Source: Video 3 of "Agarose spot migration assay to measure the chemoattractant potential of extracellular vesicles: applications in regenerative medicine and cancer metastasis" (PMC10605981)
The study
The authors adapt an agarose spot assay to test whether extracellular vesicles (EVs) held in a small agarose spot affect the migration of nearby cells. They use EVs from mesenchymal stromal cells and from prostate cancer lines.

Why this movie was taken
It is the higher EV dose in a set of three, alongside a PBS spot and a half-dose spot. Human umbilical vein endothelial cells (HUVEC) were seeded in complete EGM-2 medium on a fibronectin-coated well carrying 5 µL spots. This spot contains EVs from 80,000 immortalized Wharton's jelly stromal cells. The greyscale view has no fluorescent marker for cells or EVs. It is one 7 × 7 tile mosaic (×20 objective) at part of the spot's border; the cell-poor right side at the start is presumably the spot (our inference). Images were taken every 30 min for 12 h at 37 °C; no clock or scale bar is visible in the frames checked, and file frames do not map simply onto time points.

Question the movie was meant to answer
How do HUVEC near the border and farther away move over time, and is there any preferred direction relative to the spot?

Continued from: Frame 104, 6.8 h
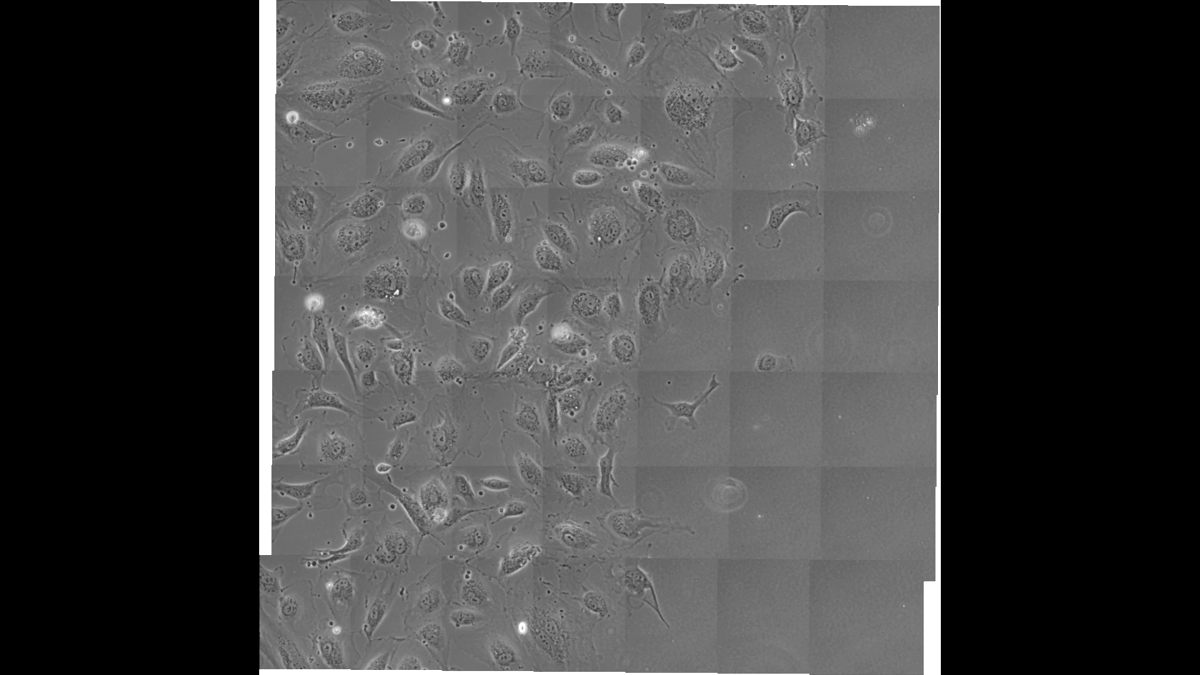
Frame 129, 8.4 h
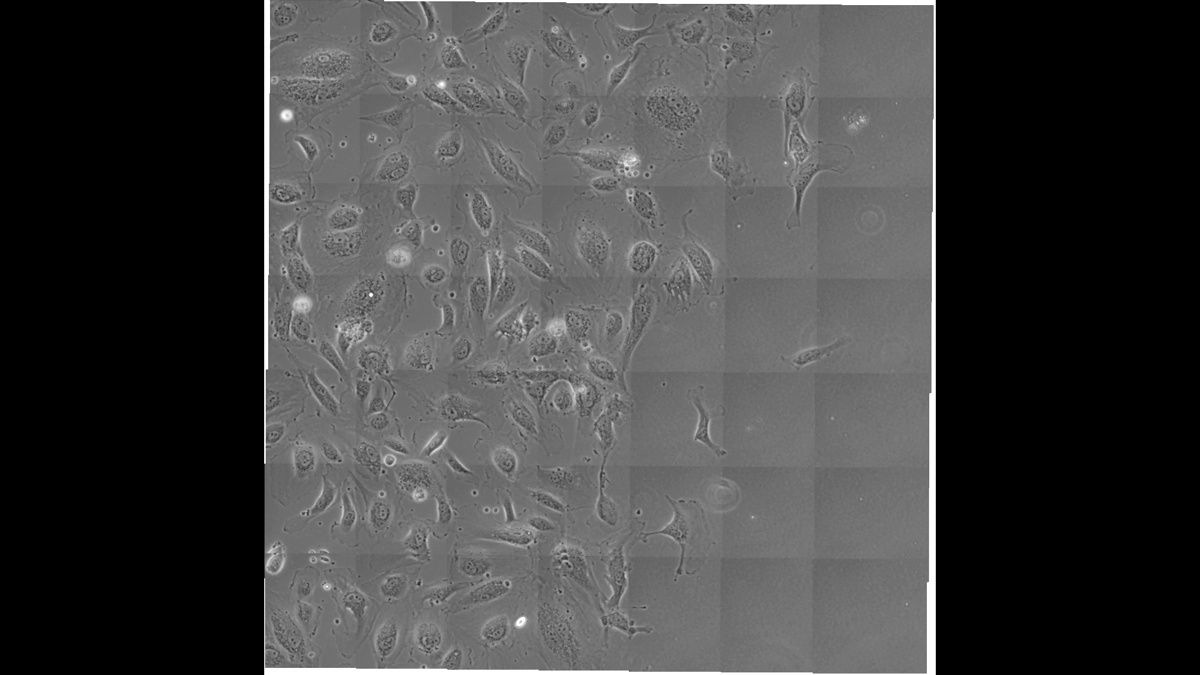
Endothelial cells at the front are now making whole-cell advances onto the presumed spot, though only individually. Allowing for the mosaic shift, the isolated mid-border cell re-polarized from a compact oval into an outward-pointing spindle and gained nearly another cell length. With no neighbour in contact, its persistence suggests internally maintained front-rear polarity, although an EV cue is possible. Lower down, a cell drew in its long process and then crawled outward by about a cell length; a broad fan now leads and two thin, still-attached tails trail behind.

Others contradict a uniform pull. The forked cell stretched and shortened mostly along the border, while the upper leader moved along it to touch the group above, its lamella still facing free surface. Several border cells also elongated along the edge.

Division is clearer: in the close-up, an oval cell became a bright, touching pair, then two small angular cells. A second pair near the far lower corner likewise flattened. Daughters thus add to crowding, but these arose away from the front.

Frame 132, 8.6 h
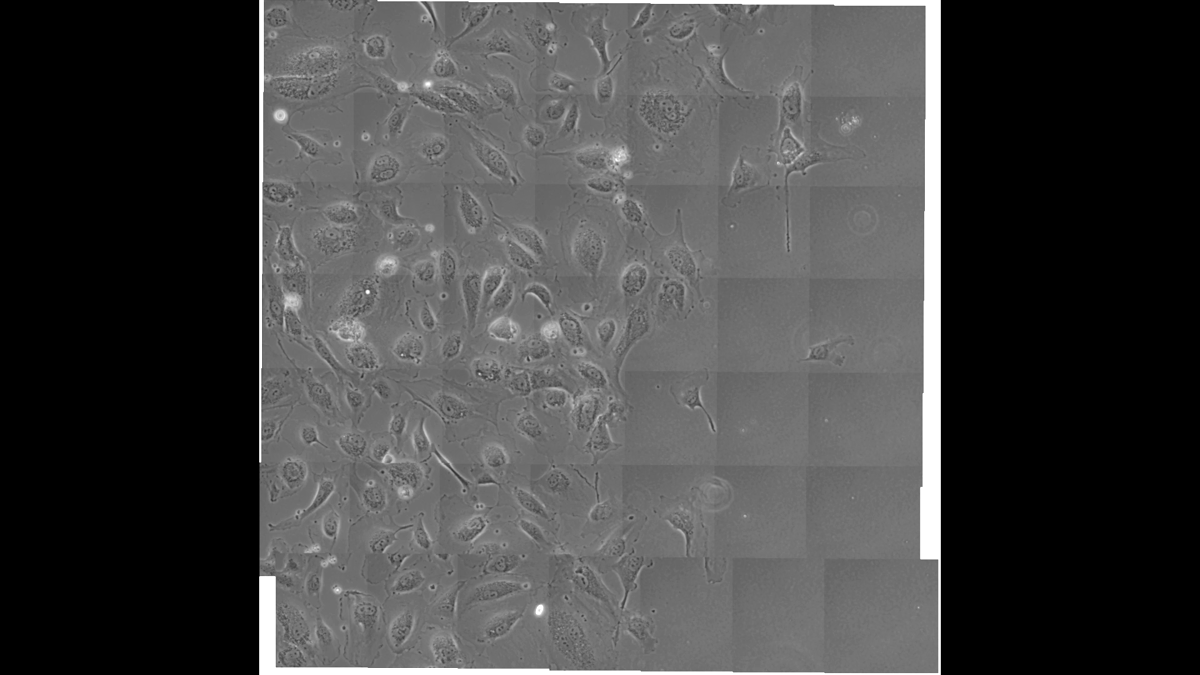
Endothelial cells on the presumed spot are resolving competing fronts, and the gains are again individual. Allowing for the mosaic shift, which differs in the lowest tile row, the small cell behind the upper group dropped its long rear process and crawled outward by about a body length. The isolated cell shortened as its rear caught up, a smaller advance, and its front split into two protrusions. The lower fan-shaped cell released one of its two tails and edged outward.

The upper leader narrowed its outward lamella while its other arm became a long, beaded strand. That tip now lies beyond its old position, so this arm probably advanced as a second front before thinning under tension, rather than simply being left behind. The forked cell moved along the border, its new lamella ahead and a thin tail behind.

Farther back, one ragged cell became phase-bright, through retraction or early mitosis. Such varied steering still fits exploration of free surface without excluding an EV cue.

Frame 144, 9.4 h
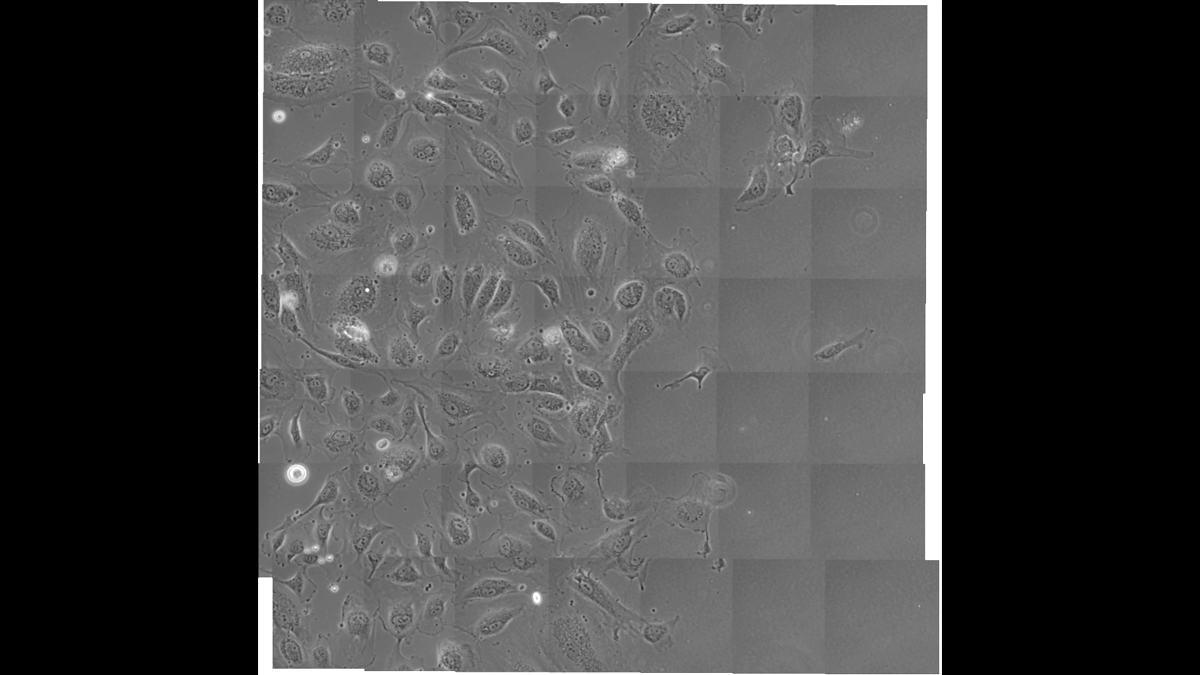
The endothelial cells are withdrawing losing processes and committing to single fronts. The upper leader has pulled its long, beaded arm almost back to the body, while its outward lamella survives and edges forward. That arm was therefore transient, probably weakly anchored and overcome by myosin tension.

Allowing for the mosaic shift, the isolated cell merged its split front into an outward-slanting spindle and gained about half a cell length; one lowest leader gained similarly. The forked cell instead travelled along the border, dropping its tail but stretching a new arm back toward the crowd. The lower fan-shaped cell widened its lamella and shortened its trailing process. Two mid-border cells became compact without advancing. Mixed steering still favours exploration over a uniform EV pull.

Farther back, a flat cell became a bright sphere in place, probably rounding for mitosis, although detachment is possible. The ragged phase-bright cell now looks mottled, with no clear daughters, which weakens the case for division there.

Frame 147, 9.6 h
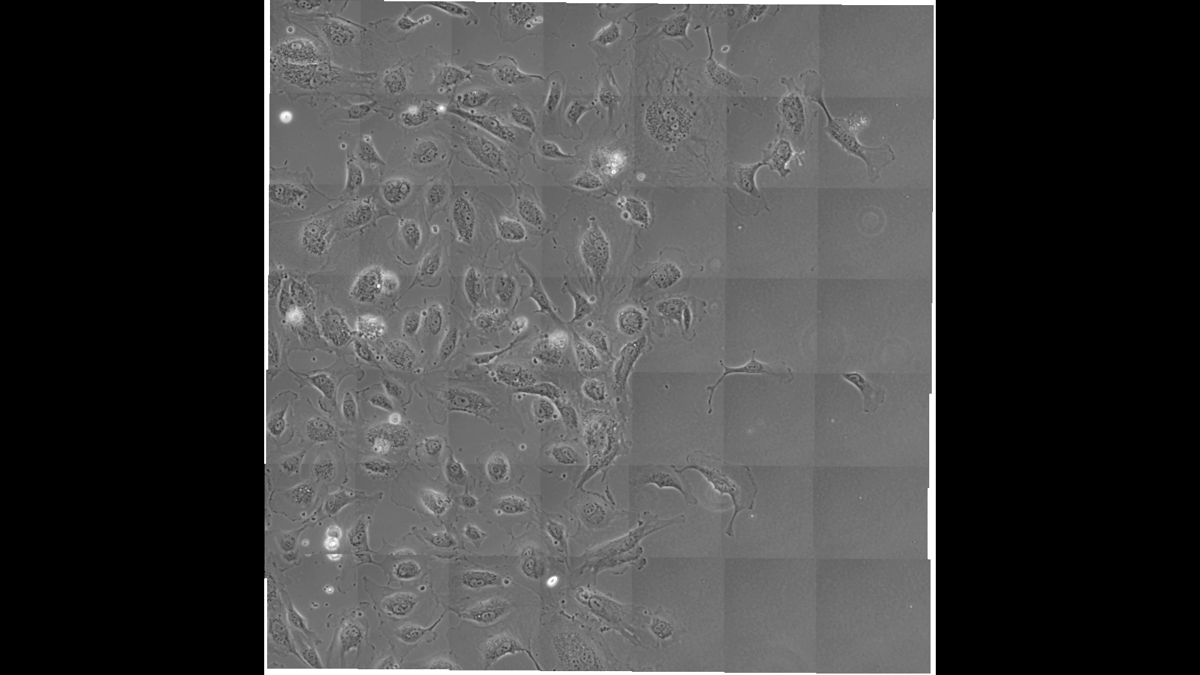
Most leading endothelial cells are gaining ground outward, but each steers its own way. Allowing for the mosaic shift, the forked cell, previously confined mostly to the border, crawls at least a body length outward, with a long arm trailing behind it. The lower fan-shaped cell also advances and swings along the border, and a spindle cell follows until the two nearly touch. The upper leader's body moves past the debris behind a broad lamella, while a taut process ends in a second fan near the group, so it is pulled between two anchored ends.

The isolated cell gains little outward and instead turns sharply along the border behind a new lamella. That weakens my earlier reading of persistent polarity, and does not look like close tracking of an EV gradient. Outward movement with diverging headings suggests that each cell steers itself once past the edge.

Farther back, the bright sphere has left its place. A single flat, granular cell lies close by, so the sphere may have re-spread undivided, though detachment is possible. A bright touching pair some distance away, nearer the border, stands where another flat cell lay, so it is more likely that cell's daughters than the sphere's.

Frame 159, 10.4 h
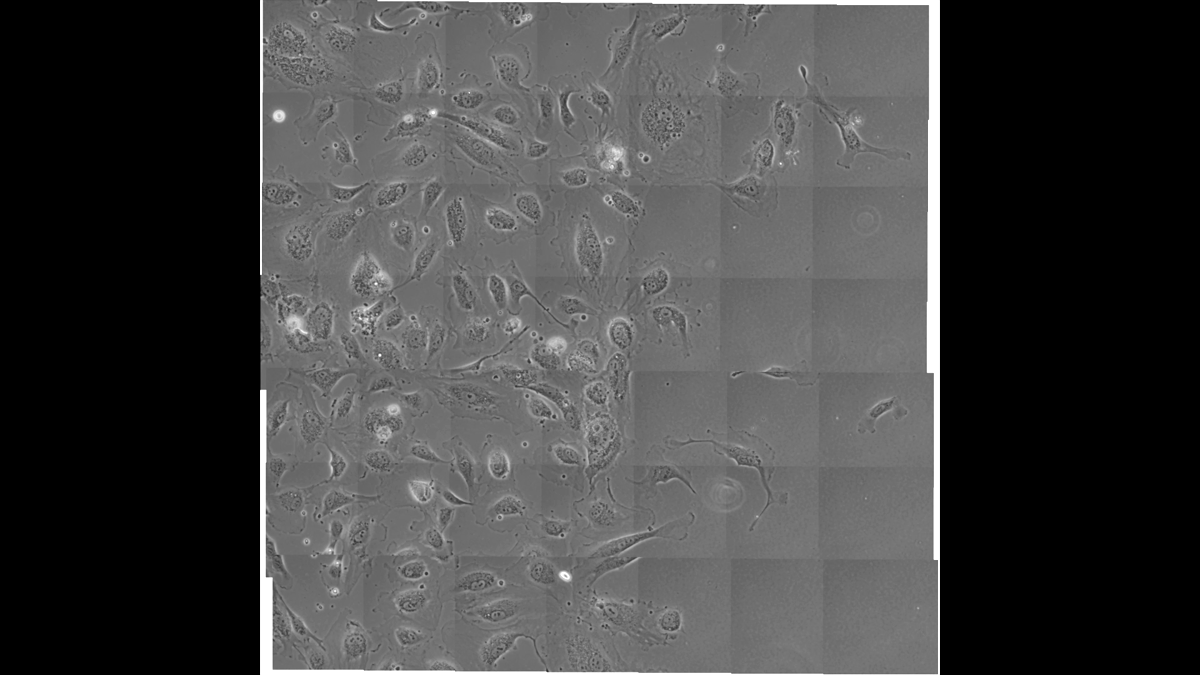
The leading endothelial cells are splitting their fronts and releasing old anchors, which limits net travel. The upper leader's broad lamella has become a long outward arm and a shorter one along the border, while its rear fan collapsed to a narrow tip. Its body gained little relative to the debris, probably because traction is divided between opposing ends.

Allowing for tile shifts, the forked cell lost its long hanging arm and moved outward, though a seam hides the exact gain. The isolated cell advanced diagonally, now with lamellae at both ends. The lower fan-shaped cell swung away from the spindle cell, keeping two long processes, as contact inhibition might produce. In the upper group, one cell spread a broader outward lamella as its neighbour drew back from debris. Such divergent steering does not look like tight tracking of an EV gradient, but leaves an EV effect on entry open.

Farther back, the bright touching pair gave way to two small, flatter cells, supporting division there.

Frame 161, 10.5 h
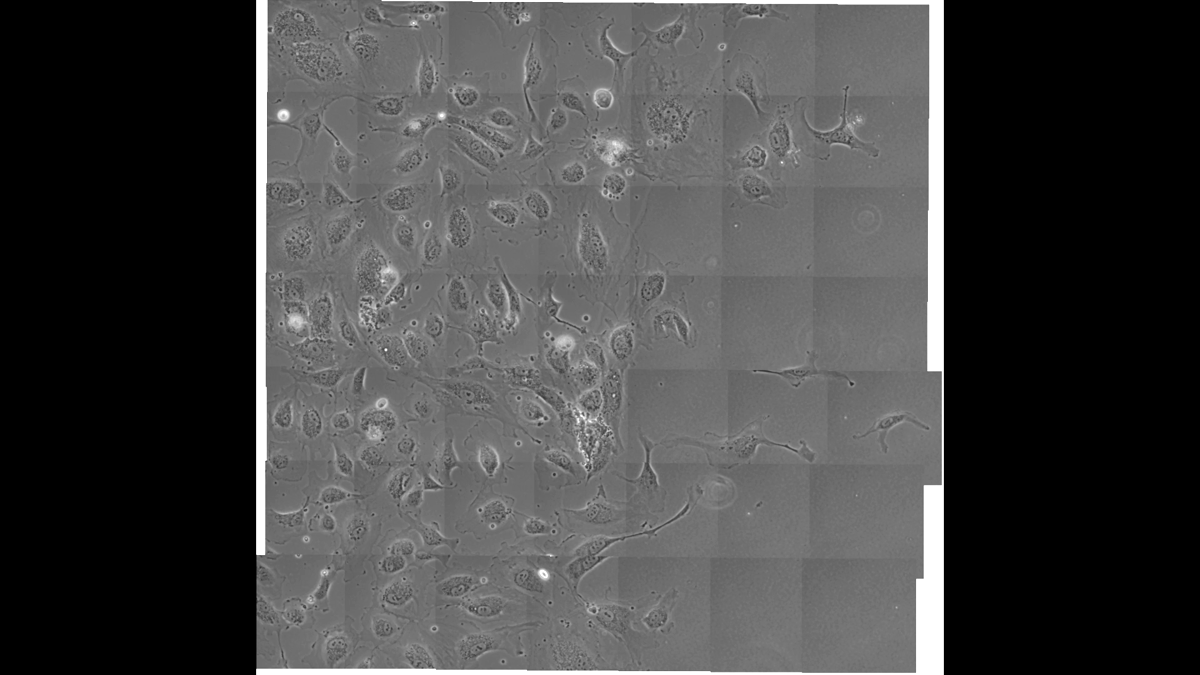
The leading endothelial cells are pulling in or swapping arms faster than they move their bodies, so outward progress is mostly stalled. In the close-up, the lower fan-shaped cell has withdrawn its long, forked process and turned a new one, fan-tipped, toward the spot, while its body barely moves. A small scrap remains along the old process's course, probably membrane torn off where adhesions held against contraction.

The isolated cell's two lamellae have collapsed into three thin arms, with no clear outward gain. The upper leader has shortened its outward arm and slipped back slightly. Only the forked cell among them clearly advances, by about half a body length. A lower border cell sends a thin process further while its body retreats. Such reversals still don't suggest steady EV guidance.

Behind the front, one cell has rounded into a bright sphere, possibly for mitosis. A large border cell has become coarse and phase-bright; stress or early death is possible, but overlap or contraction could look alike.

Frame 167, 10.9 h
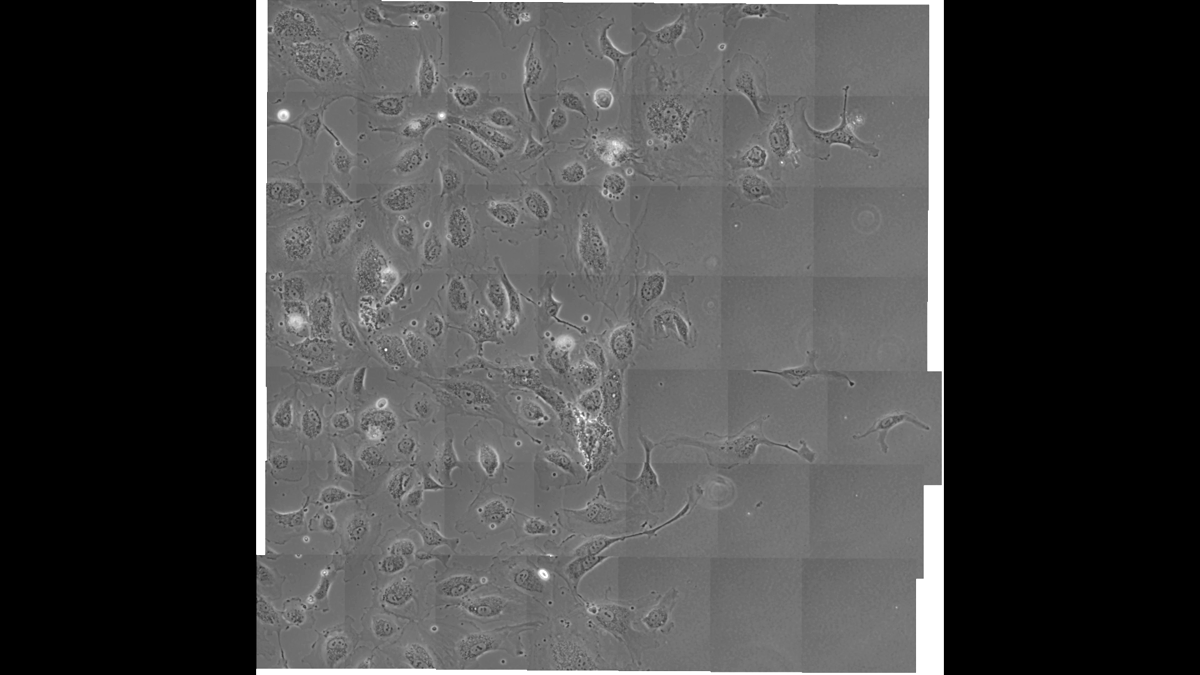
The endothelial cells show no visible change: every lamella edge, thin arm and cell body keeps its outline, both in the crowd and on the presumed spot. Living HUVEC would be expected to ruffle and shift granules even while their bodies stay put, and these cells reshaped markedly between earlier time points. The match therefore most likely means that the same time point is being shown again, not that the cells have paused, adhered more firmly or arrived at an EV source.

The open questions stay open. The bright sphere behind the front has neither split nor re-spread, so mitosis remains unconfirmed, and the coarse, phase-bright border cell shows no further sign of death or recovery. This interval adds no evidence for or against attraction to the EVs, and it should not be counted as time spent stationary when judging migration speed.

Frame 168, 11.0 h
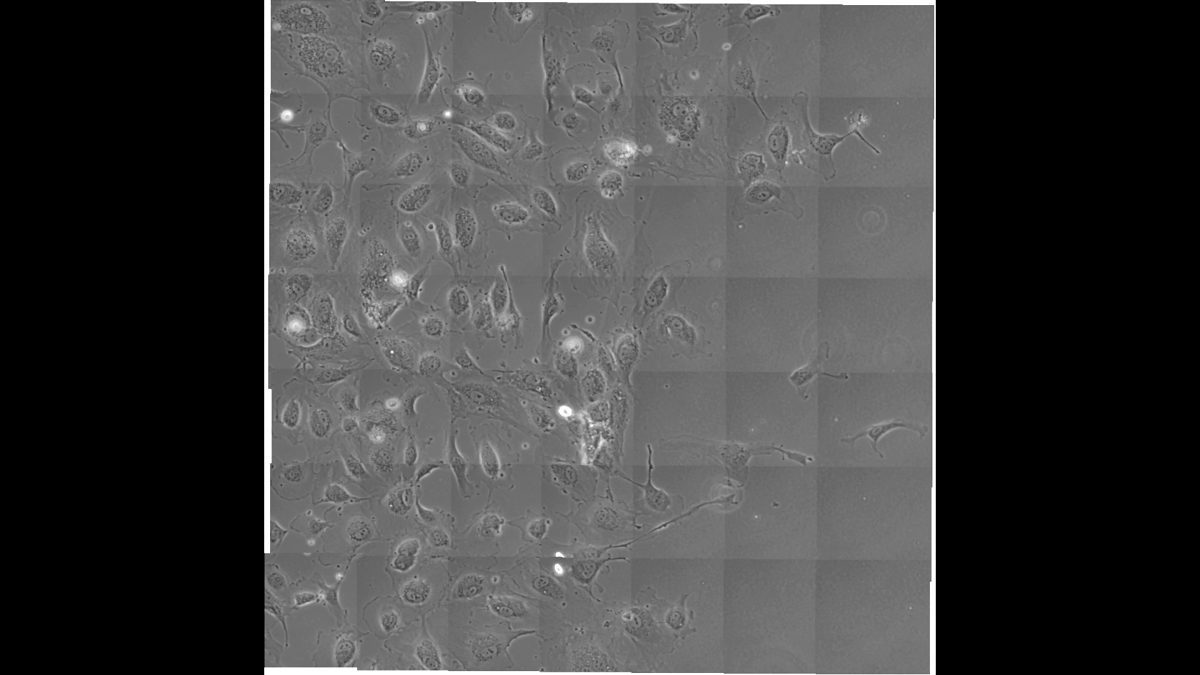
The leading endothelial cells are settling tugs-of-war between opposing fronts, and some lose ground. The upper leader's body slips back toward the crowd by about half a body length relative to debris. One of its arms has vanished, and its outward arm is now a thin strand kinked at the debris, while the lamellae nearer the crowd persist. Those broader adhesions probably held better, so contraction pulled the body toward them.

The forked cell drops its long rear tail with only a slight outward gain. The lower fan-shaped cell replaces one lamella with another along the border, and the isolated cell barely advances. A lower border cell's process reaches farther out, thin and beaded, without its body following. This still favours probing over steady EV guidance.

A ridged border cell has flattened, so its folds were reversible contraction. The bright sphere has given way to small, flatter bodies, consistent with division but unresolved. The coarse border cell looks brighter and patchier, and a very bright, compact body has appeared beside it, rounding for mitosis or dying; suspicion of injury there grows.

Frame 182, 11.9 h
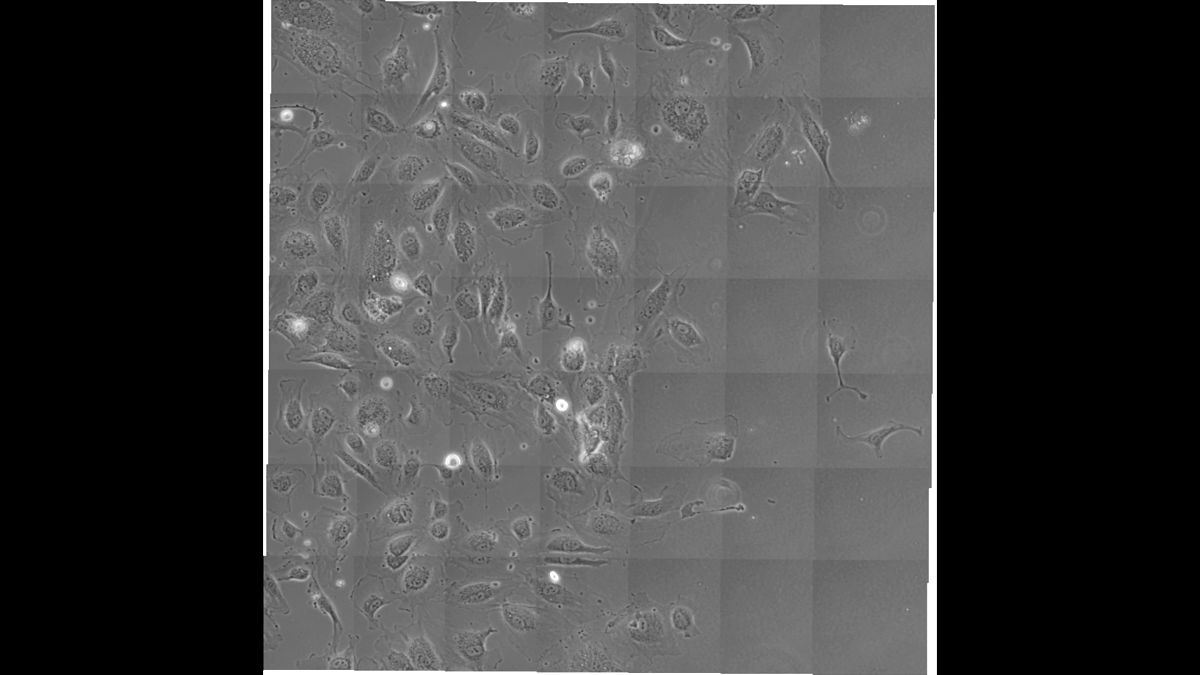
The leading endothelial cells are choosing which anchors to keep, and often it is not the one facing the presumed spot. All of this falls within one imaging step, so its order is unresolved. The upper leader has lost its outward strand and become a bipolar spindle along the border, with a small new fan at one tip. The lower fan-shaped cell has withdrawn its outward arm and slipped back slightly, keeping a broad lamella toward the crowd. Only the forked cell advances, about a body length diagonally outward, with a branched process behind; the isolated cell barely moves. The long beaded process is gone, leaving a dense piece with a thin tail, perhaps a torn fragment.

Within the crowd, a spindle cell has been replaced by a small bright ring beside a flattened remnant; rounding or detachment is possible. The coarse border cell stays as bright and folded as before, with the compact bright body still beside it, so injury remains possible. By now several cells have moved well outward by reversible, diverging routes. At the PBS spot, cells along the edge stayed outside over as long a time, so empty space alone probably does not explain entry; EV cargo or looser gel attachment could.

